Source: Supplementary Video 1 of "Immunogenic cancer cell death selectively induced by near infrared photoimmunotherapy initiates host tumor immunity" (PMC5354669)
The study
The authors bind an antibody carrying the light-absorbing dye IR700 to target cells, expose them to near-infrared light, and study the cells' physical and immune-related responses.

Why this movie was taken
It follows the 3D shape of one live HER2-transfected mouse NIH3T3 fibroblast (3T3-HER2), incubated 24 h with trastuzumab-IR700, before and during continuous near-infrared light (700-950 nm). Imaging is label-free low-coherence quantitative phase microscopy, which detects light reflected by the cell, mainly its membrane. Yellow-green is a rendering colour, not a fluorescent marker. Top: oblique view on a grid. Bottom: side view of the same cell. Volume stacks are 50 slices over 16.4 µm, 12 s each. The printed clock runs from -100 to 100 s; time zero is presumably light onset, but this is not stated. Scale bars 20 µm.

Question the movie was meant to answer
Does the cell's shape or volume change with light exposure, and if so how and when?

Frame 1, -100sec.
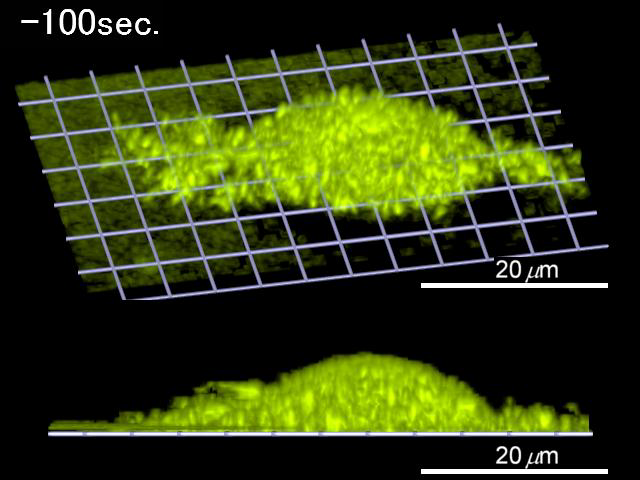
This adherent fibroblast keeps its shape by balancing two systems: an actomyosin cortex anchored to the substrate through adhesions, and a plasma membrane whose barrier and ion pumps hold osmotic swelling in check. It carries transfected HER2, so after 24 h with trastuzumab-IR700 the dye should sit mainly on HER2 at the cell surface, with some probably internalised. In other work, near-infrared light cleaves ligands from IR700 and leaves the conjugate hydrophobic. The antibody-receptor complexes are then thought to aggregate and damage the membrane, letting water in until the cell swells and bursts. The experiment asks whether shape or volume follows that course here.

At -100 s, presumably before light, the cell is spread and well attached. Its thick middle, which probably houses the nucleus, rises as a smooth dome roughly 8-9 µm high and thins into low processes at both ends, giving the elongated, polarised form expected of a fibroblast. One process reaches the edge of the imaged volume, so the cell may extend further. No balloon-like bleb stands out from the dome, so the cortex and membrane appear to be holding together. The fine bumps are probably reflection texture, not individual membrane protrusions. Bound conjugate alone has not visibly rounded the cell, although one time point cannot show that its volume is steady.

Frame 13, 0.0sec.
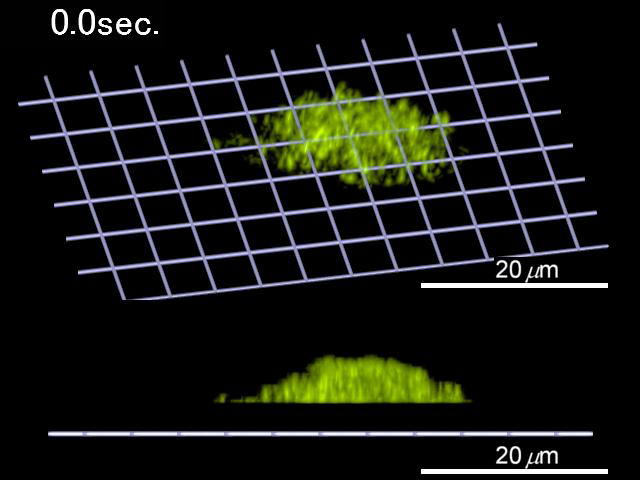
The cell shows no swelling by time zero. The dome's apex stays about 8 µm above the substrate plane, so there is no sign yet that water is entering faster than the membrane and pumps can compensate. That fits a cell at or just before light onset, when little or no IR700 should have reacted.

The apparent loss of the cell's lower part is probably not biological. The lowest 3-4 µm is missing along a flat plane, as if the volume had been cut or thresholded. A cell that had let go of the substrate should round up or lift its apex, and this one does neither. Both low processes lay largely in the missing zone, so their absence cannot be read as retraction.

The shoulder beside the dome lay above that plane and has also gone, and the dome's flanks look narrower and rougher. Local contraction is possible, but weaker detected reflection is at least as likely. Comparing this cell's volume with -100 s would therefore be misleading.

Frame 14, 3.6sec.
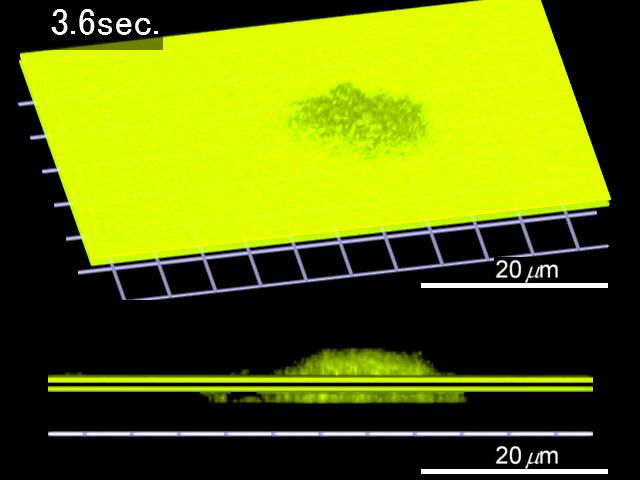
The fibroblast still shows no convincing swelling and no bursting. Its apex reads about 9 µm above the substrate plane, under 1 µm higher than at time zero and close to its height at -100 s, although it now lies at the top of the imaged depth, so a further rise would be hidden. One shoulder of the dome looks fuller. Water entry through early membrane damage could do this, but so could a change in detected reflection, and one time point cannot separate them. No bleb stands out.

The two thin, bright sheets are stray light swamping a few slices, because they cross cell and empty medium alike at constant heights; they are not membrane or spilled contents. A companion movie of a treated cell, apparently the one lit for only 5 s, shows the same kind of paired sheets at its own time zero. They therefore probably mark the switch to near-infrared light, which puts onset within this time point, with IR700 on HER2 only beginning to react.

This shallow volume is renewed every 3.6 s, so the full 12 s stack is not being taken, and the cell is seen almost at one moment. The base is still cut off at the same flat plane, which supports the earlier reading that its loss is not detachment.

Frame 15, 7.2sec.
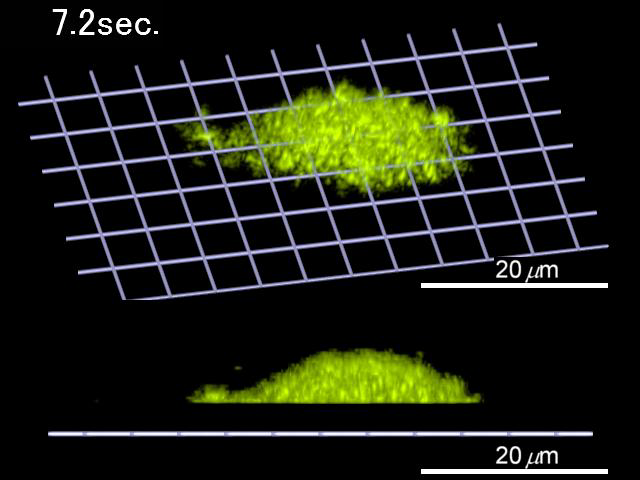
The fibroblast has its pre-light shape within the imaged depth, so nothing yet shows swelling. The dome again slopes continuously into a low shoulder and process on one side and a broader flank on the other. Cut at the same two levels, its side outline at -100 s encloses the same area, about 110 µm², and the flanks coincide within about 1 µm. The apex just touches the upper limit near 9 µm, so only the flanks can be judged.

The fuller look since time zero is therefore mainly recovered reflection, probably from the brighter or broader illumination after the light was switched. Early water entry is not needed to explain it, and the shoulder's return weakens the idea that local contraction removed it. No bleb or rupture stands out, so the membrane and cortex are probably still containing the cell.

The bright sheets have gone, as expected if they marked a brief switching event at light onset. IR700 may be reacting on HER2, but this shape does not show it.

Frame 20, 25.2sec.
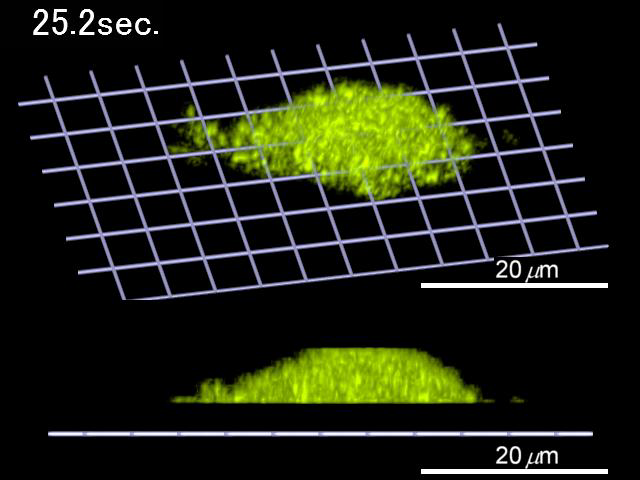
The fibroblast has probably begun to swell. Through 14.4 s its outline within the imaged depth stays steady, close to that at -100 s. From 18 s its upper surface presses against a flat cut-off about 9 µm above the substrate plane, and the section cut there widens steadily, from roughly 9 to 12 µm, while the flanks fill out by about 1 µm. This progression exceeds the flicker between neighbouring time points. It fits water following ions through a membrane damaged by light-activated IR700 on HER2, faster than pumps can compensate, though neither the damage nor the water entry is visible here.

The cell moving up through the imaged slab, by focal drift or lifting, remains an alternative, since low fringes also reappear at both ends. The paper's companion movie of a cell without the conjugate argues against a routine light effect, as that cell's height stays within about 1 µm under continuous light. The processes stay extended, so the cell is not rounding up, and no bleb or rupture shows; the cortex and membrane probably still spread the strain evenly. True height is now hidden by the cut-off.

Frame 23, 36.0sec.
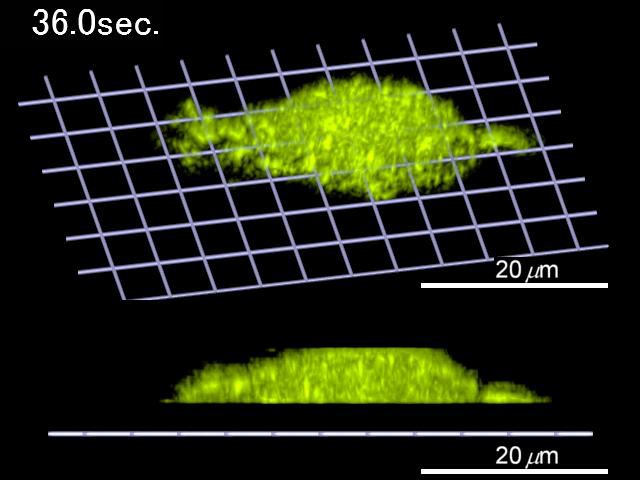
The fibroblast continues to swell within the imaged slab, and its processes now join in. The section of dome meeting the upper cut-off widens steadily from about 12 to 17 µm, and the whole outline within the slab grows by more than a quarter. Both processes rise by about 1.5-1.7 µm above the lower cut, the slender one emerging from almost nothing. The dome's outline on the substrate barely widens.

Osmotic swelling would do this: adhesions pin the base, so water entering through a membrane damaged by IR700 on HER2 would push mainly the free upper surface outward. Focal drift or lifting of the whole cell remains possible, since the dome's flanks also rise by roughly 1-1.5 µm and a cell shifted up by about 2 µm would look similar in this slab. The continued, steady growth is more easily explained by swelling, but the slab alone cannot settle it.

The processes were there at -100 s, so the slender one is probably thickening into the slab rather than newly protruding. No bleb or rupture stands out, and the cell has not rounded up.

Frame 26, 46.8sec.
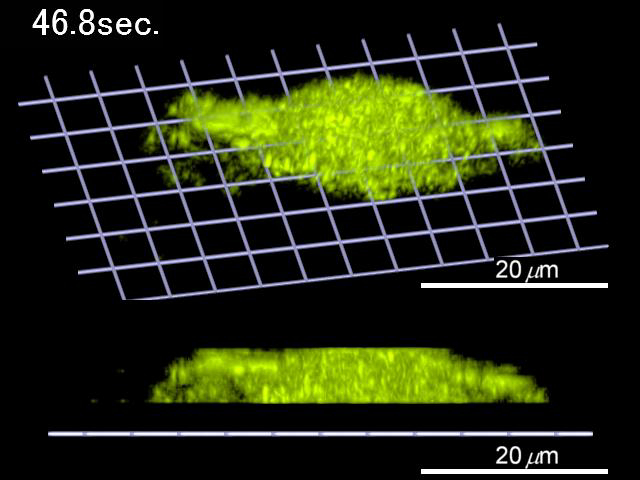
The fibroblast's processes now swell more than its body. The broad process rises by about 2 µm until it meets the upper cut-off, extending the flat-topped section from about 17 to 27 µm, and the slender process rises by 1.5-2 µm. Meanwhile the dome's texture climbs only about 0.3 µm and its far flank well under 1 µm, and its outline on the substrate hardly widens. Focal drift or lifting of the whole cell should move body and processes together, so most of this change is a change of shape.

Within the broad process a bright upper layer climbs while the region beneath becomes patchy and dim. Water inflating it through membrane damaged by IR700 on HER2 could raise the membrane over dilute, weakly reflecting fluid. A process peeling off its adhesions and rising locally would also leave a dim space below, and the missing base hides which it is. In other work, 3T3/HER2 cells given this treatment also deform and burst at both ends of the long axis (PMC5732807).

Sparse specks beyond the cell were already present at 10.8-18 s and do not follow the rise, so they are probably noise. No bleb or rupture stands out.

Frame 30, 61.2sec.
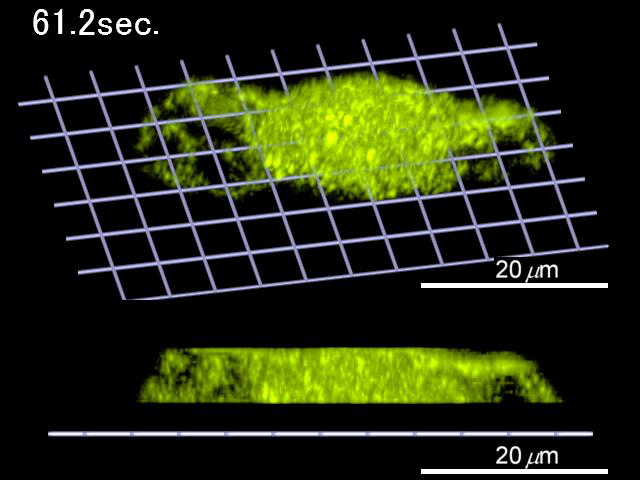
The fibroblast's processes keep swelling while its body nearly stops rising. A bright cap on the broad process climbs out through the upper cut-off, leaving a rim about 10 µm across around a dim interior. Its outer wall still reaches the lower cut, so this region now spans at least 5.5 µm, although its outer part stood only 2-4 µm above the substrate plane at -100 s. The slender process also rises by about 1.4 µm, with a dim gap opening beneath its upper layer, and both ends extend 1-1.5 µm outward. The dome's texture moves up by only about 0.2 µm, so drift of the whole cell cannot explain the change.

Water entering through membrane damaged by IR700 on HER2 could balloon the membrane over dilute, weakly reflecting fluid, while the crowded body stays textured. A companion movie of a treated cell, apparently given only 5 s of light, shows the same form: a process at one end inflates into a bright shell around a dim interior. The opening here lies in the cut plane, so it does not show rupture.

Growth is slowing: the outline within the slab gains about 7% over this interval and almost nothing in the last 3.6 s. Local lifting of the processes may still contribute.

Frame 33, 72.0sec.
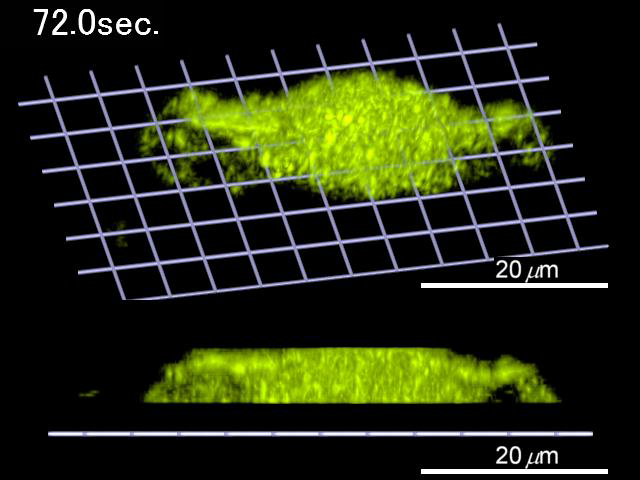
The fibroblast's processes partly deflate while its body holds its height within the slab. At 64.8 s the bright cap of the broad process abruptly drops back below the upper cut-off by about 0.5-0.75 µm, closing much of the earlier opening. It then keeps sinking more slowly, and its outer part is about 1.3 µm lower by 72 s. The slender process loses only about 0.5 µm, leaving a dip beside the dome. The outline within the slab shrinks by about 4%, still nearly twice its area before swelling.

The two ends fall by different amounts and the dome's texture shows no matching drop, so a downward shift of the whole cell does not explain this. Fluid could be leaking through damaged membrane at the ends, moving into the body, or the membrane could be settling onto the cytoskeleton. In other work, such cells rupture at their periphery and then stop gaining or even lose volume (PMC5732807), but no tear or escaping material is visible here.

The broad process still has a cap about 5 µm above the lower cut over a dim interior, so it remains swollen. Damage from light-activated IR700 on HER2 is still the best explanation, with the clipped dome hiding whether the body itself continues to rise.

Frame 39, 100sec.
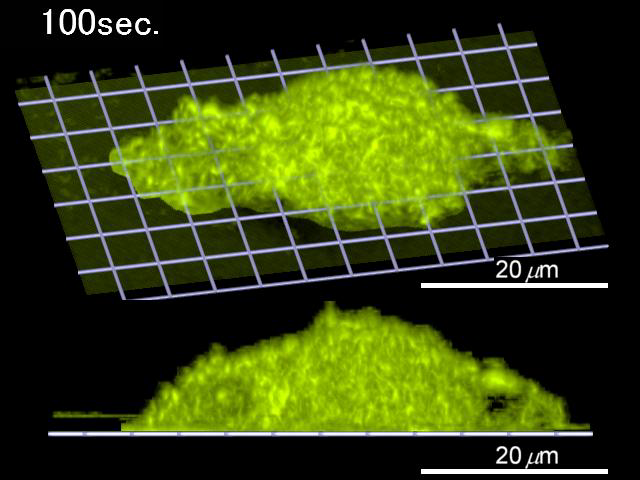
The fibroblast has swollen substantially while its base still meets the substrate. With full depth restored, the dome stands about 13-14 µm high against 8-9 µm at -100 s. The broad process now reaches 7-9 µm and the slender one 6-8 µm. The faint floor around the cell lies within about 1 µm of its height at -100 s, so drift or lifting cannot supply a 5 µm rise.

Timing is also clearer: cut at the levels used at 72 s, this cell has almost the same outline area, although the broad process is slightly lower. Most of the swelling visible in the slab had therefore occurred by then, with little outward spread since; further rise of the dome above the cut cannot be excluded.

Water entering through membrane damaged by light-activated IR700 on HER2 best fits this, with adhesions pinning the base so that the free upper surface gives way. A more sensitive rendering is unlikely to explain it, because a similar faint floor was already present at -100 s.

The broad process has also changed its margin. Where it was ragged with small projections, smooth, rounded lobes now fringe its base beside the substrate. These could be blebs or flattened lamella; in other work, blebs after this treatment form low at the cell's periphery (PMC5732807). The small apical peak could be a bleb or reflection noise. No rupture is evident.

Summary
This fibroblast limits its volume through membrane barrier and ion pumps, while its cortex and adhesions hold its shape. In other work, light-activated IR700 bound to surface receptors damages the membrane, so water enters (PMC9646249). At -100 s the cell was an elongated dome about 8-9 µm high with low processes. From 0 to 72 s only a slab about 3-9 µm above the substrate was shown, renewed every 3.6 s. Bright sheets at 3.6 s probably mark light onset. Through 14.4 s the cell matched its -100 s shape. From 18 to 36 s the dome's cut section widened to about 17 µm and the processes thickened. From 36 to 61 s the dome's texture barely moved while both processes rose by several micrometres over dim interiors; they then partly deflated from 64.8 s. At 100 s the dome stood about 13-14 µm high and its processes 6-9 µm, with the base still on the substrate and smooth lobes along the broad process. Swelling fits best. Membrane damage and water entry were not visible, and no rupture was evident.

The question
Largely answered for shape. The frames at -100 and 100 s show the dome gaining about 5 µm in height over a nearly unchanged length, while low processes became thick. Swelling became visible around 18 s, probably about 15 s after light onset, and the outline within the slab had nearly stopped growing by 55-60 s, at about twice its starting area; the dome above the cut could not be followed. Volume therefore probably rose substantially, although it was not measured, and the side outline may overstate it: similar cells gained about 15-34% in other work (PMC5732807). In the paper's companion movies, a cell without conjugate under continuous light kept its height over 156 s, and a treated cell in dextran also did not rise, which together point to conjugate-dependent, osmotic swelling. Each is a single cell, matched to its description by file order, and no unbound-dye control is included.

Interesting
1. Both processes developed dim interiors by 61.2 s, and a dim pocket persisted in the slender one at 100 s. A companion treated cell, apparently lit for 5 s, formed a similar hollow balloon at one end minutes later. These could be dilute cytoplasm, vacuoles or membrane lifted from its cortex. Fairly confident that they are real, low on identity. Test with cytosolic, membrane and F-actin markers.

2. The cell grew upward while its length barely changed, suggesting that adhesions constrain swelling. Fairly confident of the pattern, less of the cause. Test by weakening adhesions or inhibiting myosin, then comparing the swelling direction; hypotonic shock would show whether osmotic swelling alone looks the same.

3. The processes' main height gain followed the dome's visible widening, then partly reversed while the dome's texture stayed put, so whole-cell drift does not explain it. Other work found rupture at both ends of such cells despite evenly distributed conjugate (PMC5732807), so cortical stiffness, membrane tension, leakage or fluid redistribution might matter. Moderate confidence in the pattern, low on cause, because the slab hides low structures. Test with full-depth imaging alongside HER2 mapping and a membrane-impermeant dye.

